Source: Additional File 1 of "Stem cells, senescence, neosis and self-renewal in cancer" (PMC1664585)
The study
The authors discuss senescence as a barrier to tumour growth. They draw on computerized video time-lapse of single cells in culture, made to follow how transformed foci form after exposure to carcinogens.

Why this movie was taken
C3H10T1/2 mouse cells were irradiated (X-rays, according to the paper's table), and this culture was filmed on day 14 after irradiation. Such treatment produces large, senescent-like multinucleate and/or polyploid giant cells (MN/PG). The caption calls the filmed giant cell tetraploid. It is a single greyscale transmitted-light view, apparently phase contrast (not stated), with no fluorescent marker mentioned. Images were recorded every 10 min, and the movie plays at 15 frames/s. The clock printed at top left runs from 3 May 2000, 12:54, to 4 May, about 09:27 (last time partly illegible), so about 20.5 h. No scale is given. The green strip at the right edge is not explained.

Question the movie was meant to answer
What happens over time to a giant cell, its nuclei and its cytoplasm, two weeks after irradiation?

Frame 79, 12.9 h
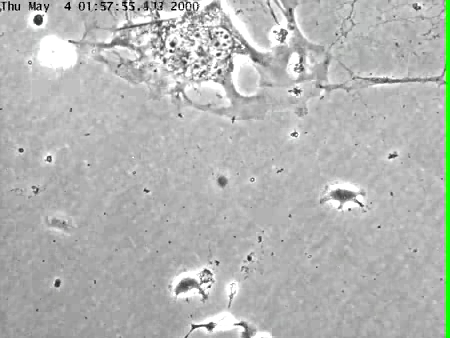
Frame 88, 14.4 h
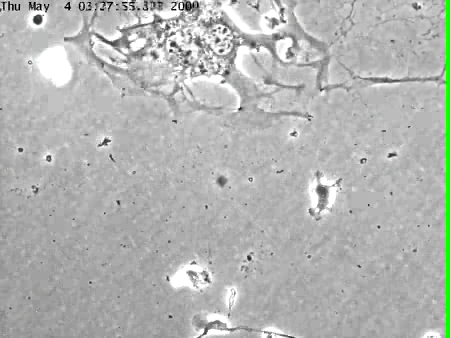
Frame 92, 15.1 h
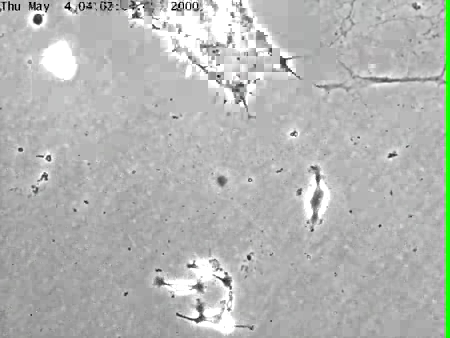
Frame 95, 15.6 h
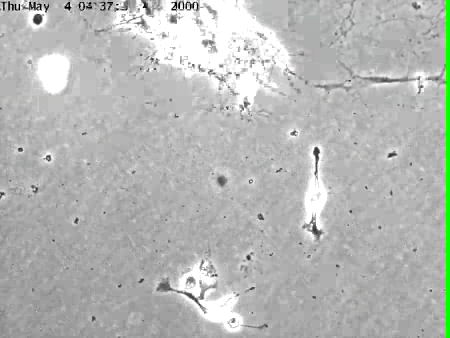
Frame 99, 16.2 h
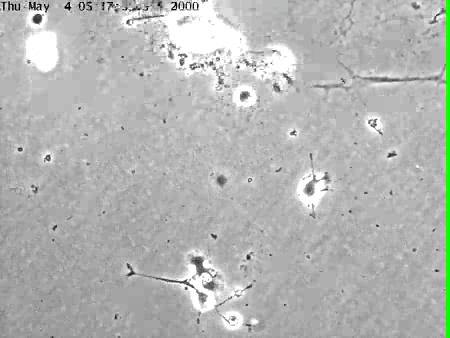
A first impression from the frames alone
Several apparently separate cells collapse as one unit within a recorded interval. Seen: between about 14.8 and 14.9 h the giant cell's sheet, the left neighbour's territory and the right neighbour's web vanish together. One elongated refractile mass then appears, extending out of view, while the sideways strand and the small cells remain attached. Known: tension can peel a coupled sheet. Inference: the neighbours may be one continuous very large cell, possibly with more nuclei out of view, or junction-coupled cells peeled by a single failure. That would change what counts as the giant cell.

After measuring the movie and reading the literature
Giant cell and its side areas detach together
Fifteen hours into the film, a giant irradiated mouse cell and the flat areas on both sides of it let go of the dish within the same ten minutes; those areas are more likely arms of the same cell than neighbours, but the film cannot prove it.

First, what cannot be decided. Whether the giant cell and its side areas are one cell needs a membrane dye, dye transfer, DNA stain and faster imaging. None exists for this movie. The evidence is one complex, filmed once.

The collapse itself is real. Between frames 90 and 91, one ordinary ten-minute step by the printed clock, texture was lost from 74% of the left area, 55% of the centre and 75% of the right web. Of 124 frame steps, this one ranks first in all 3 of 3 territories, and the runner-up is 12% or less. All 4 comparison objects (strand, upper-right network, small cells, round cell) stayed at ordinary values in that step, although some of these boxes are noisy at other times. Landmarks shifted 0.3 pixel or less.

The first reader missed a stage. Frame 91 shows a compact bright cap at the top edge. The elongated mass returns only in frame 92, and later rounds up among fragments. Recoil towards an attachment out of view, then sagging or brief re-spreading, would fit; that is inference.

Are the side areas neighbours? On the right, a thin lamella runs from the giant cell's flank with no boundary visible by frames 26-32, and after the first retraction the regrown sheet and the web are again joined in the sharp frames 77-78. On the left, the sheet is continuous in frames 36-45. No nucleus was seen in 16 enlarged crops. I therefore favour one lobed cell, at about 60%.

Several results go against it. Only 1 of the 2 abrupt retractions was collective: at 45-46 the lower sheet lost 39% while the three territory boxes lost 2-7%. A gap opened between the left area and the main body at about frames 47-53 and then closed, which could be a seam between two cells. The nucleus search was by eye and had no ordinary flat cell as a positive control. Compression hides the right junction just as it joins, and also hid a faint sheet seen in frame 1, so I withdraw my earlier claim that the right web was a new outgrowth. A coupled group peeling together stays at about 33%; fibroblast sheets are known to peel over minutes (PMC13274700).

It did not repeat in 3 of 3 other movies opened, of which only S2 is comparable; it tore locally. The source's caption calls this primary neosis, its only figure is a scheme, and the passages read do not mention the collapse. Ordinary loss of adhesion in a failing giant cell is the likeliest account; cause, trigger and death are untested.

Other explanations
1) Several cells joined by junctions or shared matrix peel after one failure: about 33%. For: the left gap at frames 47-53; the 1 of 2 partial retraction; dense fibroblast sheets peel over minutes (PMC13274700). Against: no visible nuclei or lasting boundaries in the side areas; sparse culture. Not excluded.
2) Separate cells detaching by coincidence or a common shock: about 5%. For: a 10-min gap could hide a flow pulse. Against: 4 of 4 comparison objects stayed at ordinary values in that step, and no clock gap or shift. A weak pulse could still be the trigger for rival 1 or the main reading.
3) Artefact (splice, codec, drift, refocus): about 2%. For: codec blocks in frames 91-93 and hidden faint detail at other times. Against: 0.3-px landmark stability, and the change persists to frame 125.

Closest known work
Nearest: PMC13274700 (opened in passages). Dense NIH-3T3 fibroblast/matrix sheets peel spontaneously, after perturbation or edge cutting, over 5-25 min, contract and stall at pinned points. Same: unitary peeling of fibroblasts on a scale of minutes. Differs: confluent multicellular skin on PDMS. Left as new: only that one irradiated giant-cell complex in sparse culture did something similar.
PMC8334289 (opened in passages): most irradiation-induced polyploid giant cells die, some give progeny, by time-lapse. The passages read describe no collapse or lobes.
PMC5343895 (opened in passages): irradiated giant cells that stay adherent are viable to three weeks; floating cells appear. No filmed detachment in the passages read.
PMC11394378 (opened in passages): review; giant cells by polyploidization and/or fusion.
PMC1664585 (source, opened).
PMC6398478 (abstract only): contractile stress detaches epithelium in tubes.

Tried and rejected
Stage jump or refocus: rejected. Missing time: rejected. Shock detaching everything: rejected by spared objects; weak trigger remains. Extra nuclei in side areas: none seen in 16 crops, by eye, no positive control of an ordinary flat cell. Right web as a new outgrowth: withdrawn, frame 1 shows a faint sheet there. Gap on the left: traced frame by frame, still ambiguous. Raw frame differencing was dominated by exposure jumps in S2, so texture loss was used. The dark-spot landmark gave unreliable shifts when registered across frames 45-48, so only frames 89-95 are quoted for it. Direction of propagation cannot be tested at 10 min. Searches found no filmed equivalent, limited to titles and abstracts.

